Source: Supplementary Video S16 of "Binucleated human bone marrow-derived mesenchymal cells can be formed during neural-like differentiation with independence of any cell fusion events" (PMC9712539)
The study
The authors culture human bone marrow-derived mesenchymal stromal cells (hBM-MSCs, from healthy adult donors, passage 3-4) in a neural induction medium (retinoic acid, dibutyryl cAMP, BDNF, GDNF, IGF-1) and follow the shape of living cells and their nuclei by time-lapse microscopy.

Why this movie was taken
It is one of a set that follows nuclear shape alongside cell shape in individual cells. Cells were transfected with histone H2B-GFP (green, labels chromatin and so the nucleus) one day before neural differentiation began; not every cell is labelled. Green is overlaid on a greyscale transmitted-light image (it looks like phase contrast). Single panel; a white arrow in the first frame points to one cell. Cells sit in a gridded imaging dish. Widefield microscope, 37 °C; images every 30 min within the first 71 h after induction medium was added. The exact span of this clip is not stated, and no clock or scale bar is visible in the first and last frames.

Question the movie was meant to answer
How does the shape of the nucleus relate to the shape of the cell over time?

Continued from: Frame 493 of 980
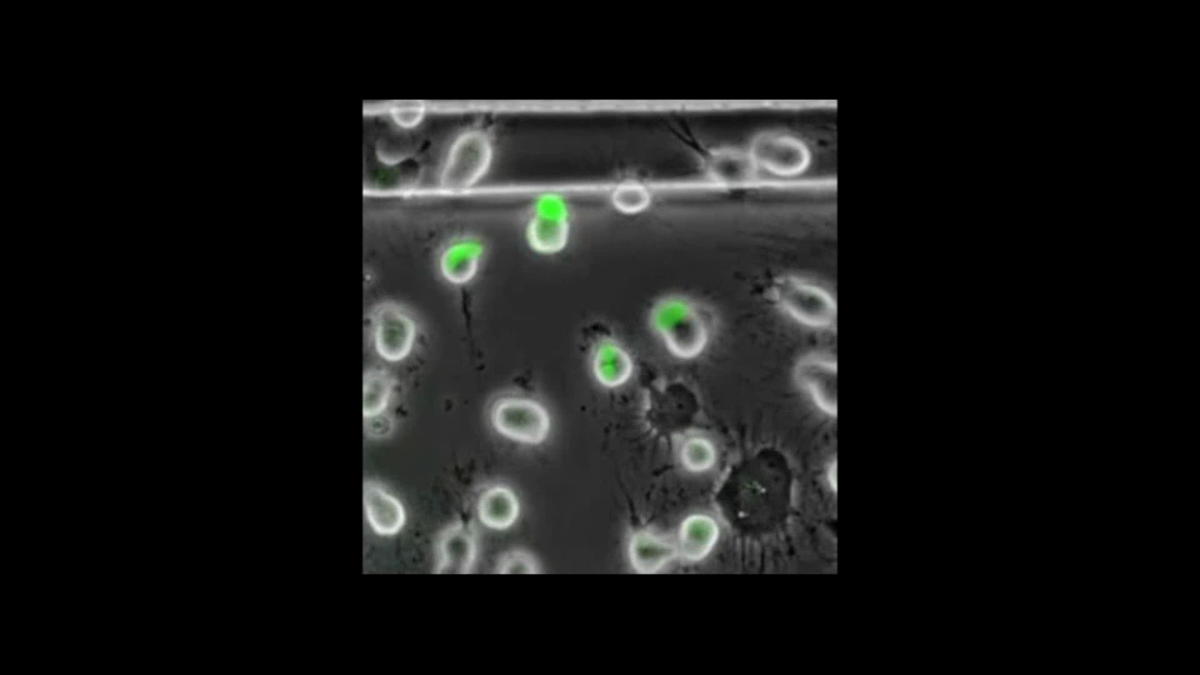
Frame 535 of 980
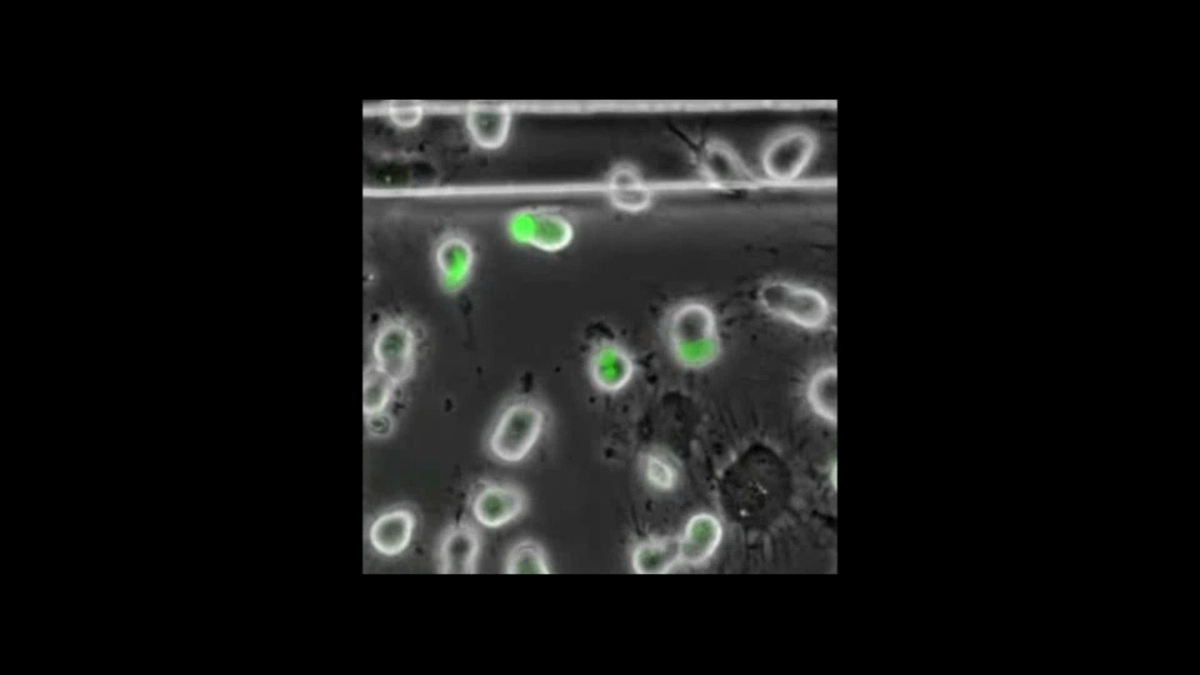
Opposite circulation continues in two neighbouring cells, so the forces turning each nucleus are probably generated and given direction within that cell. The tapered cell's nucleus travels in steps from the pole opposite its fixed process, down the flank, and back to the process, roughly completing the lap begun earlier. Its pointed end still leads and turns with the path, fitting either frontal pulling by dynein or shaping by cortical flow.

The right-hand nucleus lingers at its pole for more than half of the interval, then sweeps quickly along the near flank to the opposite pole, apparently in its earlier direction. It bends into a bean on the way and ends as a blunt cap, with the body's axis turning too. Slow build-up and sudden release of cortical tension could explain this burst.

The grid-line ball swings sideways, returns, then swings again while its waist persists, resembling pivoting more than passage through the neck. The marked cell's nucleus keeps its cleft with only modest reshaping; no labelled nucleus divides.

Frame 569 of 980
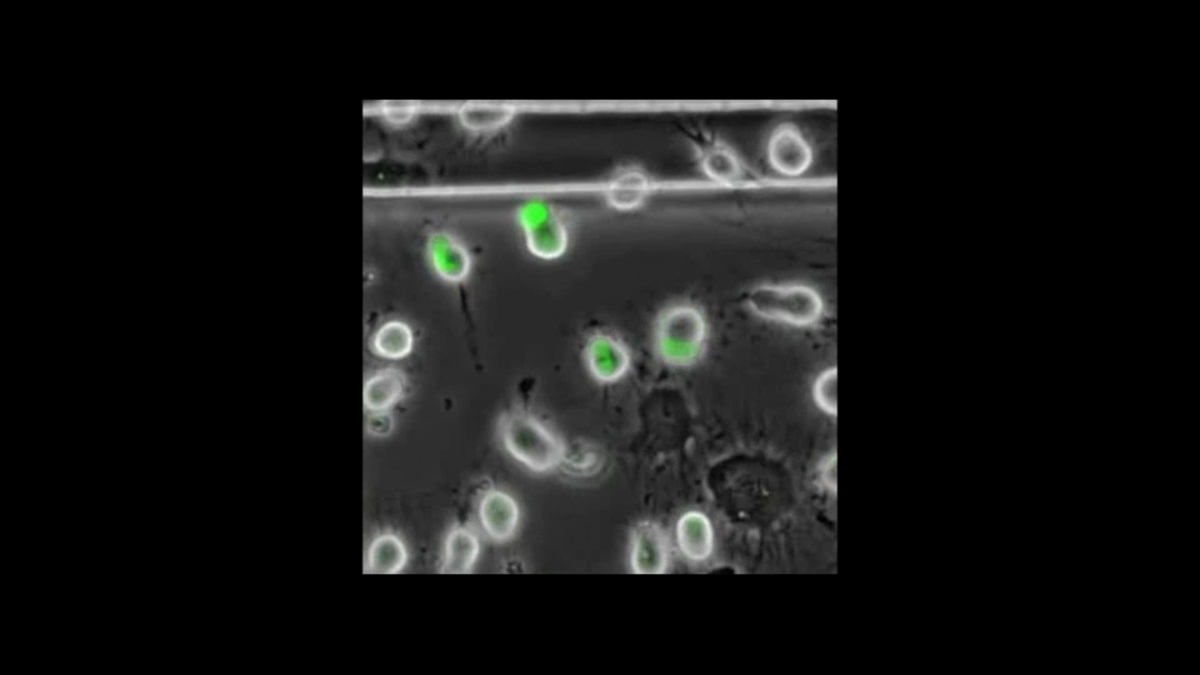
The right-hand cell carries its nucleus through about a full lap of the cell edge, from the lower pole along the far flank, over the top, down the near flank and back. The direction is unchanged, so its earlier pause was temporary. The lap takes four images, about two hours at 30 min sampling. The body's long axis turns with the nucleus, probably because the nucleus bulges the cortex; cortical flow and dynein pulling both remain plausible.

The tapered cell's nucleus again moves the opposite way, from its fixed process up the outer flank toward the far pole. Its leading end becomes broad, which weakens my case for frontal pulling. Its process still holds its place, so there the nucleus is moving inside the cell rather than with it.

The grid-line cell pivots its ball and body by roughly a quarter turn while keeping the waist, and the marked cell's cleft persists with little reshaping. Meanwhile, two flat, phase-dark cells near them show fringes of fine processes: the larger never rounded up, and the smaller is the neighbour that respread. An unlabelled round cell beside the smaller one, already shrunken, disappears within one step, probably by detaching. Spread, compact and failing cells thus coexist.

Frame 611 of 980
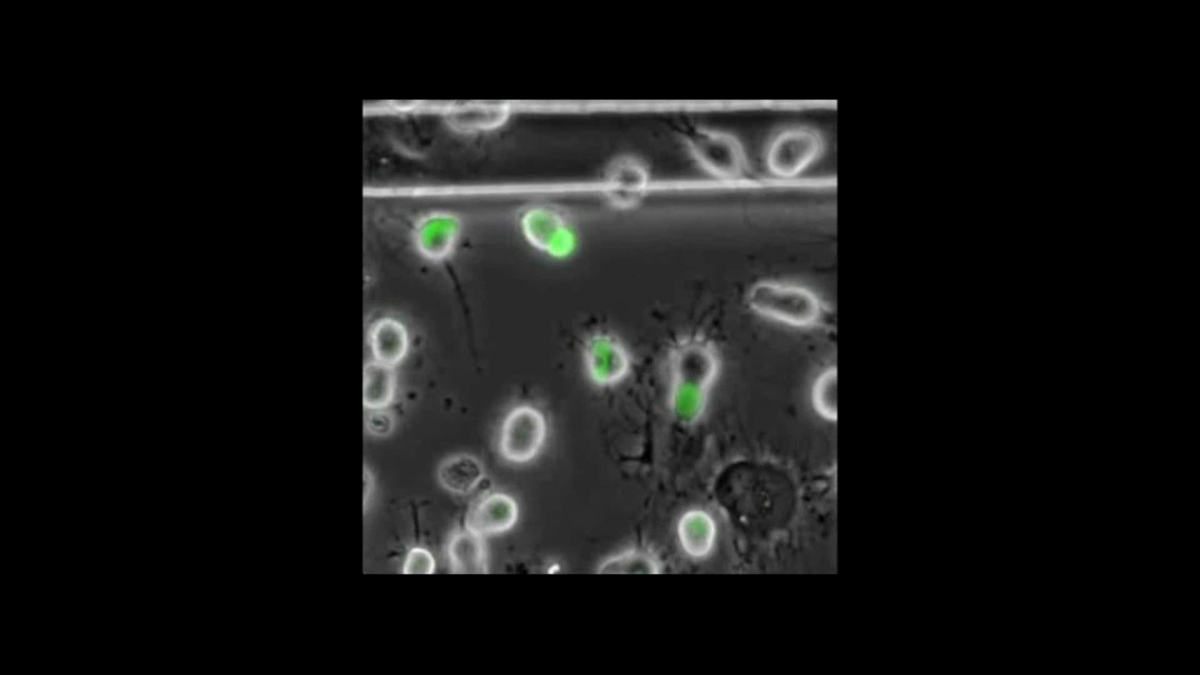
The right-hand cell has switched from circulating its nucleus to moving as a polarised cell. First its nucleus makes another lap in about an hour and a half, from the lower pole to the upper far side, then the near flank, and back. One step spans nearly half a turn, so the usual direction is assumed there rather than seen. The cell then advances about one body length toward the flat cells with the nucleus in front. Fine processes at its rear, probably retraction fibres, suggest that it has regained adhesion and traction. As a narrow front lobe forms, the H2B-GFP mass changes from a blunt cap to a lengthwise oval, so here the nucleus follows local cell shape. Rear contraction could be squeezing it forward, or front-directed forces pulling it. The smaller flat cell in its path narrows and leaves dark branches.

The tapered cell's nucleus continues the opposite way, over the far pole, becoming a broad cap. The grid-line ball holds still, then swings through more than a right angle in two late steps with its waist intact, again favouring pivoting. The marked cell's cleft persists.

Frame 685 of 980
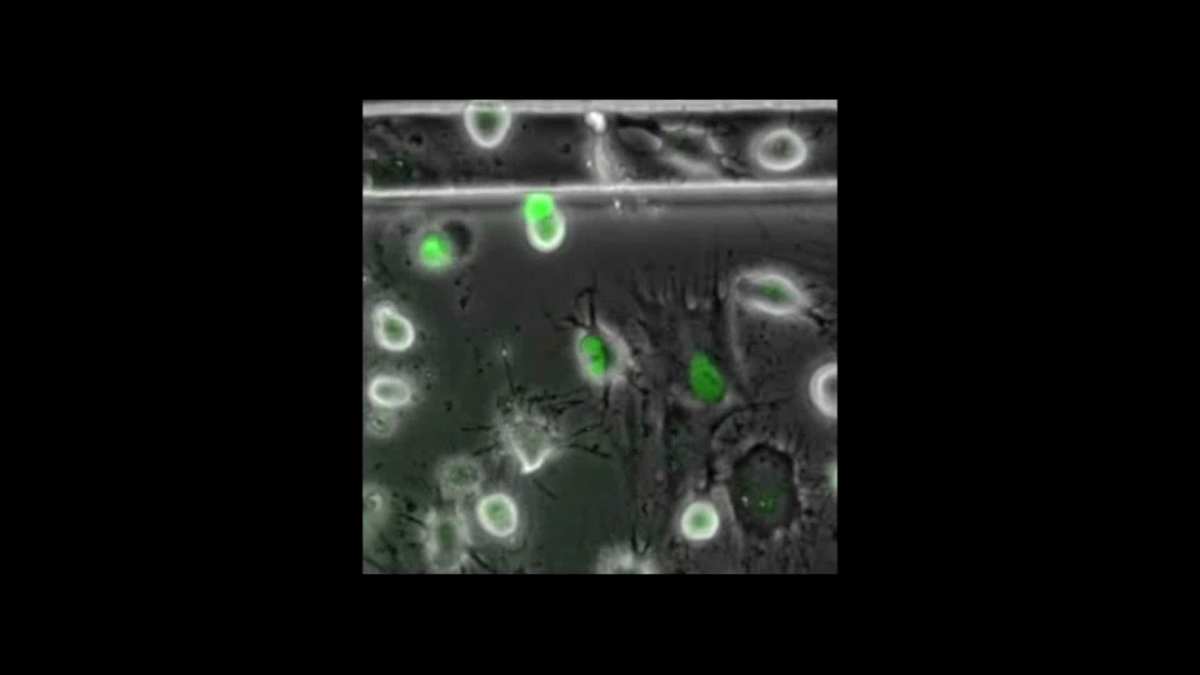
The right-hand cell stops migrating and respreads. It stays elongated for most of the interval, then within about an hour its thick, halo-rimmed body flattens into a broad, phase-dark sheet with a fringe at its former rear. That fringe widens as the cell spreads, so the fine processes I called retraction fibres were at least partly growing protrusions. New adhesions and actin polymerisation probably drive this. The nucleus leaves the pole, becoming a smoother oval with dark spots, probably nucleoli, and an outline nearly twice as large; flattening under the spreading cytoskeleton would explain this without any volume change.

The marked cell also extends dark, forked processes, yet its nucleus stays clefted. Compaction is therefore reversible here.

Other cells fail instead. The marked cell's unlabelled neighbour shrinks to a small, dense ball with droplets beside it, then becomes a granular, spiky mass that hardly changes, more like a collapsed remnant than a spread cell. A round cell straddling the grid line shrinks amid debris. The tapered cell contracts tightly around its nucleus, its long-fixed process largely disappears and a phase-dark lobe, perhaps a bleb, appears beside it. The grid-line ball swings round and settles with its waist kept. Diffuse fluorescence rises in cell-free areas too, so faint signal in unlabelled cells need not be H2B-GFP.

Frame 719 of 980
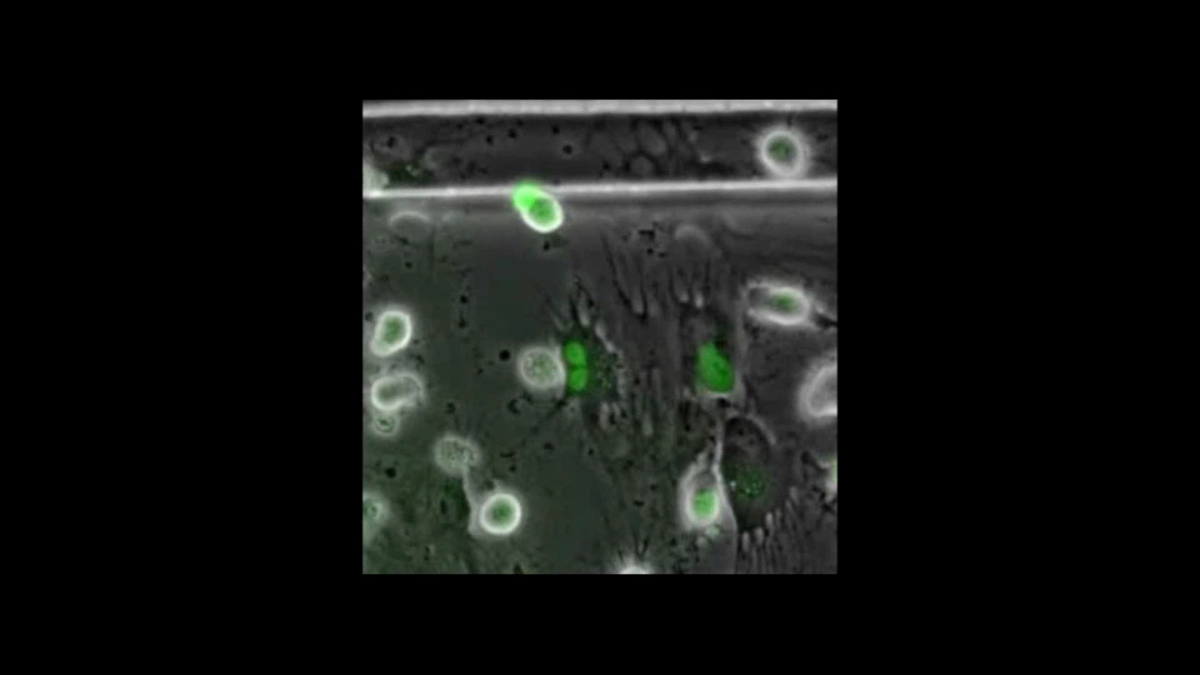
The marked cell completes the respreading it had begun: its bright rim gives way to a flat, phase-dark sheet fringed with short processes, probably as new adhesions and actin polymerisation take hold. Its nucleus does not smooth out as the right-hand cell's did. The H2B-GFP outline enlarges more than one and a half times and its long-standing cleft resolves into two smooth ovals end to end with a narrow waist. Spreading therefore seems to reveal two lobes that already existed in the compact cell. They could be one deeply constricted nucleus or two touching nuclei; in closely related cells, lobes joined by nucleoplasm are a recognised nuclear form [PMC10848534]. With no condensed chromosomes seen, division is not supported.

The tapered cell's dark lobe fades, then the cell vanishes in one step, H2B-GFP included. Detachment, probably after failing health, fits its late contraction and possible blebbing. The spiky remnant of the unlabelled neighbour disappears in the same step, so a disturbance or time gap may have removed weakly attached cells. The rounded cell now touching the marked cell is probably another arrival.

The right-hand cell stays spread, while the grid-line ball pivots with its waist intact.

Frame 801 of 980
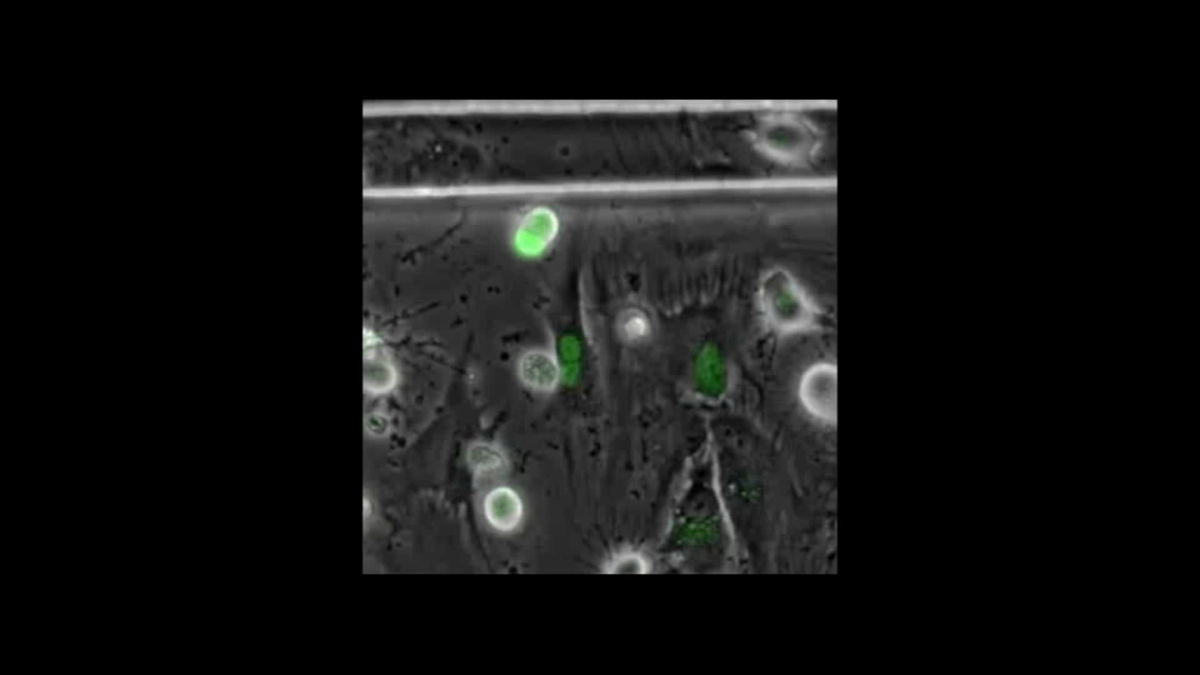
Respreading now extends to more of the culture, so cells are leaving the compact state one by one. The cell below the right-hand cell flattens steadily from a haloed body into a wide wedge, and its diffuse fluorescence resolves into scattered granules beside a dark area. That signal is therefore probably autofluorescent vesicles or transfection debris rather than chromatin, a caution for other weakly glowing cells. The haloed cell beyond the grid line also flattens.

The marked cell sends dark, forked processes toward the grid line, then merges them into a long, flat sheet, probably as adhesions and actin fill in between them. Its two smooth ovals stay end to end throughout, making two touching nuclei or a fixed deep constriction likelier than a load-dependent cleft. The right-hand nucleus turns from a tilted to an upright oval with little change in area, probably following a change in the direction of tension.

A rounded cell at the left edge abruptly throws out thin branches late on. The grid-line ball pivots, at times overlapping its body, so it swings partly out of the plane.

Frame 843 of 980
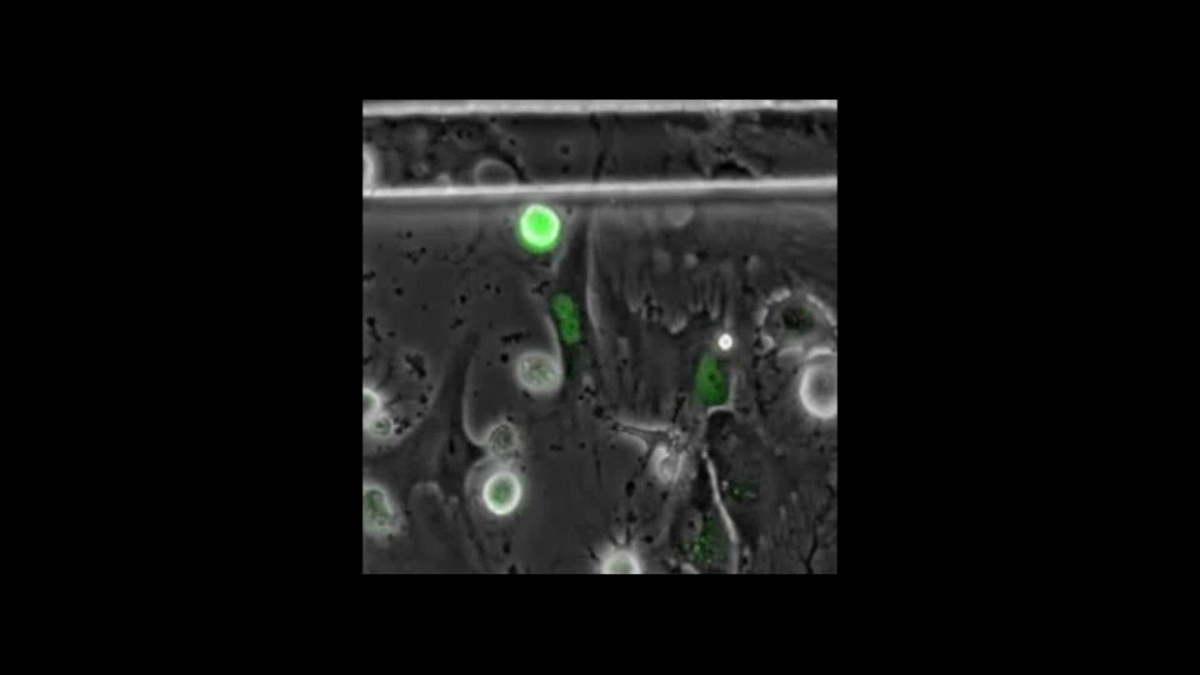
Respreading continues, and the marked cell is now moving its nuclear material through its flattened body. The two H2B-GFP ovals hold nearly still, then advance together toward the grid line late on, leaving the rounded neighbour behind. They stay end to end in the lengthening sheet, so they share one cytoplasm. Microtubule motors or actomyosin could drive this; two touching nuclei or a constricted one remain possible.

The haloed cell to the right of the right-hand cell first rounds, then ruffles and abruptly spreads in all directions, leaving a scalloped margin around a thin, dark centre, as expected from actin-driven lamellipodia. Its signal breaks into granules, so it is probably not chromatin. The cell beyond the grid line spreads similarly, slightly earlier.

The right-hand nucleus tapers into a teardrop within its flat cell, suggesting uneven tension.

The grid-line ball swings under the body, then overlaps it, ending as one round outline. Tilting on end would explain this; true loss of the waist cannot be excluded.

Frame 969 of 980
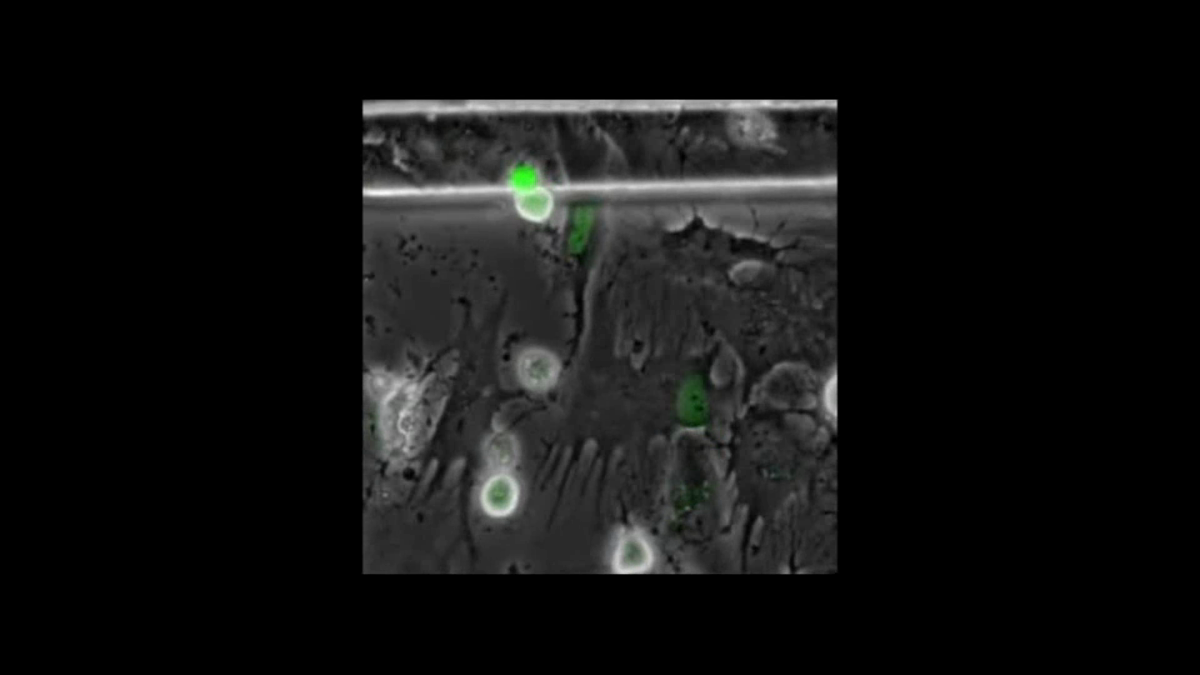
The marked cell now migrates as a polarised cell, carrying its paired H2B-GFP ovals to the grid line over about five hours while its rear narrows into a long, dark tail, then stalling beside the line. Front adhesion and protrusion with rear contraction would explain the movement; the raised line may block or redirect it. The ovals tilt one way and then the other as they go. Their waist becomes less distinct beside the line, where the image is also blurred, so squeezing together is uncertain; one constricted nucleus or two touching nuclei both remain possible.

The grid-line cell's ball emerges again on the far side of its body with a sharp waist, supporting tilting as the cause of the earlier single outline. The pair then crosses the line alongside the marked cell, which may be carrying it.

The right-hand cell stays flat, and its nucleus changes from a teardrop to an oval, shifting about half its own length. Near the grid line, an unlabelled cell becomes a thin, dark body with long, neuron-like processes between smooth concave gaps for about two hours. The gaps then fill in, as if a sheet had retracted between anchored points and respread. A left-edge cell abruptly spreads at the end, while several neighbours stay round.

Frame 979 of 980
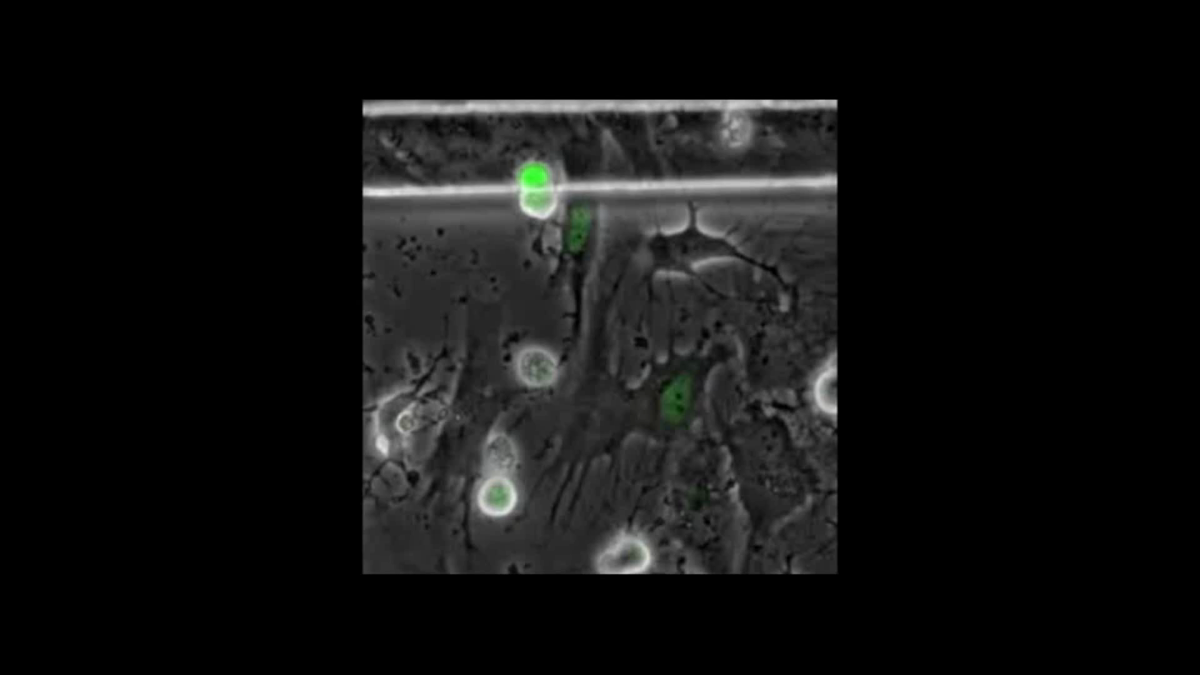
The cells remodel unequally in a single step between two otherwise static stretches, so the intermediate route is unresolved. Near the grid line, the unlabelled cell again shows a dark body with branched, neuron-like processes. Smooth concave margins now lie between them, as expected when a contracting sheet stays anchored at a few adhesions. The processes may therefore be left by retraction, as before; rapid outgrowth remains possible.

The right-hand nucleus shifts slightly toward the marked cell and changes from a smooth oval to a tilted, angular one while its cell stays flat, suggesting uneven cytoskeletal pulling. Its probable nucleoli persist. The marked cell's H2B-GFP barely moves, so it remains stalled beside the line, and its two ovals are hard to separate. The grid-line ball pivots into line above its body, waist intact.

The left-edge cell flattens further, whereas the cell beyond the grid line becomes more compact. To the end, then, cell shape influences nuclear shape without dictating it.

